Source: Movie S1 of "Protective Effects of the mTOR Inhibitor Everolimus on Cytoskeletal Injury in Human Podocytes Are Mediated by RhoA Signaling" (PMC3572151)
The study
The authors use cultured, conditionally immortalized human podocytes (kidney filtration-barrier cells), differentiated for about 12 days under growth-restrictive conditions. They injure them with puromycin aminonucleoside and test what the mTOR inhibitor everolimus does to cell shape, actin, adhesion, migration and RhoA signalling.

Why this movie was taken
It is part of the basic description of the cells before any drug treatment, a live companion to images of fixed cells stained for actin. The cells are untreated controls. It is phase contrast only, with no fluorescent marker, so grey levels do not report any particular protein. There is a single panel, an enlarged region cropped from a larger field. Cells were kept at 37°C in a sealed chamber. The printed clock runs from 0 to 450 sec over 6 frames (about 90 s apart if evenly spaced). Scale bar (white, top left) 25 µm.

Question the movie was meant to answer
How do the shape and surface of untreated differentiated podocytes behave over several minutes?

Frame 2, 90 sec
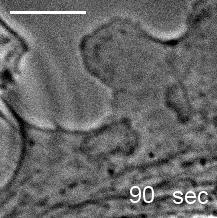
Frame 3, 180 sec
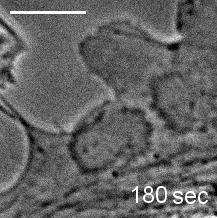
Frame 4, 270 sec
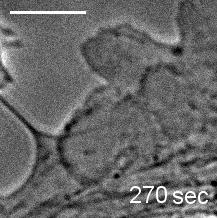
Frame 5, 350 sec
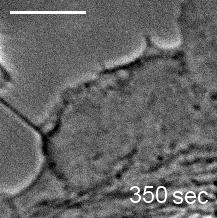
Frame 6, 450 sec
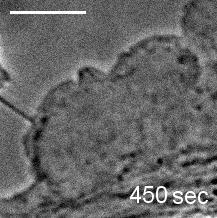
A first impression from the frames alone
Same order at two separate margins: outer cytoplasm withdraws, front and edge come together, then a lamella grows out. Frames: at 270 sec a strip of cytoplasm lies between the fused front and both margins. By 350 sec the old lobe has collapsed to a dark edge close to the expected front position, and the strip beside the second space has narrowed to one dark line. By 450 sec both places protrude, as a broad lobe at one and a thin lamella beyond the dark rim at the other. Inference: arrival of the front may reset an edge from retraction to protrusion, with the travelling actin front becoming a leading edge. This one rule would account for the collapse, the shifted regrowth and the reversal of the second space, which the notes treat mostly separately. Only two sites in one cell are seen, at 80-100 s spacing, so coincidence is possible.

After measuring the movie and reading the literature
Inner ruffle reaches shrinking cell edges, which regrow
In one untreated kidney podocyte, two stretches of withdrawing cell edge grew outward in the frame after an expanding ruffle reached them, but with one cell and six frames the movie cannot show that the ruffle caused it.

The limits come first. This is one cell in one movie, with frames 80-100 s apart and no label. Whether contact or protrusion came first cannot be ordered, and cause is untested.

What is seen is a lively thin edge in an untreated podocyte. Between 0 and 90 s two dark rings appear, enlarge, meet by 270 s and form one front running toward the margin. They look like circular dorsal ruffles; that is inferred, helped by phalloidin rings in the paper's fixed cells.

The first reader's order is there at two of three contacted margins. Beside the second space the edge withdraws about 11 µm by 350 s, part of which may be drift, while the front approaches. They are one dark line at 350 s, and at 450 s a lamella about 3 µm wide lies beyond a dark rim. The old lobe vanishes between 270 and 350 s, leaving a tether, and its edge stops within about 2 µm of the front's expected position, then advances along most but not all of its length. At these margins and an unreached neighbour, protrusion above 0.5 µm/min occurs in 1 of 60 line-intervals before or without contact and 11 of 13 after it; corrected for spot movement, 5 of 60 and 12 of 13. These lines stand for only two contacted sites and one control.

The third margin, the main-gap floor, protruded once the lower ring touched it, at an earlier time and with almost no withdrawal first. So arrival and growth go together at three of three margins, but withdrawal is not a necessary step. Nor did the front start it at the second space, where it ran from 0 s. The front becomes the edge at best at the lobe; elsewhere a lamella lies about 3 µm ahead of it.

Some measurements go against a contact switch. The neck grew at 3-7 µm/min with the next dark line still about 5 µm behind; the arm of the floor grew slowly with no front; the lobe's left end hardly regrew; the unreached stretch stopped withdrawing just when the others reversed. A signal shared across the region remains possible.

The source paper prints these frames and stars these margins, calling them only dynamic protrusions; its Figs 2 and 3 do not show this. The nearest paper has dorsal ruffles preceding lamellipodia by about 105 s in RAB35-expressing fibroblasts; fibroblast ruffles are otherwise said to turn back before the edge. What is left as new is small: fronts meeting withdrawing margins that then regrow, in one podocyte.

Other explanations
1. Coincidence, margins cycling on their own (about 0.2). For: one cell, three contacts, 80-100 s frames, slow growth of the arm without a front. Against: three of three contacts, at two different times, followed by growth; the unreached stretch did not grow.

2. Common cause, a regional or cell-wide rise in protrusive signalling making ruffles and lamellae in parallel (about 0.25, overlapping the main account). For: lobe and second space reverse in the same interval; the unreached stretch stalls then; the neck grows ahead of the front. Against: the floor reverses two frames earlier and sites follow the front.

3. Mechanical collapse of the thin outer sheet onto a thick ruffle, then respreading (about 0.15, lobe only). For: collapse at up to 10 µm/min leaving a tether at 350 s. Against: nothing as abrupt at second space or floor.

4. Drift, focus or phase halo (about 0.03 for the reversal). For: spots moved 4-5 µm net, which may inflate the withdrawal. Against: mean spot movement along x in the last interval is 0, and two dark lines are resolved at 450 s.

5. Overlap by a neighbouring cell's lamella (about 0.05). A neighbour lies upper right, but the rings can be followed within this cell.

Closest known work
Nearest: PMC5902610 (opened). In RAB35-expressing mouse fibroblasts circular dorsal ruffles precede lamellipodia by about 105 s, some expand toward the cell edge, and some travel with the protrusion at nearly the same speed. Same: ruffle then lamella, on the same time scale. Differs: needs RAB35 or growth factor, not podocytes. Left as new: the meeting of a front with a margin that is withdrawing, beside an unreached stretch, in one podocyte.

PMC5481797 (opened): ruffles as actin fronts in phase contrast that 'do not actually reach the cell edge' and usually reverse 5-10 µm away, or are pinned; 0.18 µm/s, against about 0.04 µm/s here. Differs: here fronts meet the edge.

PMC4289068 (opened): fibroblast ruffles slow, reverse, stall near edges and annihilate on collision; no protrusion on arrival in the passages read.

PMC6799977 (opened): model with Dictyostelium tests in which a wave reaching the boundary pushes it out, the same rule in principle.

PMC6413885 (opened): Dictyostelium cortical waves expand to the cell edge and are proposed to set protrusion type.

PMC3206032 (opened): ventral adhesive waves at 1.6 µm/min, studied away from the edge.

PMC3199247, PMC2851664 (opened): inside a wave resembles a cell front, outside a tail; no edge reversal in the passages read.

PMC6705860, PMC3080874 (opened): less close. Weiner 2007 (Hem-1 waves), from memory, was not in the open collection: a lead only.

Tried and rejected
Automatic watershed of gaps and rings leaked through faint edges; its areas were discarded. Patch registration was unstable; two dark spots were followed instead, with an identity risk at 90 s spacing. Row y=130 and line 'lobeL d1' gave ambiguous edges and are excluded. The first speed table (23 of 24 against 3 of 58) left out row y=170, lobe line d0, the arm and the neck, and had floor contact assigned by eye. The second table adds all of these lines; its pooled count covers second space, lobe and unreached stretch, and the floor, arm and neck are reported separately. The earlier statement of 0 of 53 against 10 of 11 is replaced by 1 of 60 against 11 of 13 raw, and 5 of 60 against 12 of 13 corrected. An earlier spot-drift figure (2.7-4.5 µm) was wrong and is now 4.1 and 5.1 µm. No p value is given, because lines within a site are not independent.

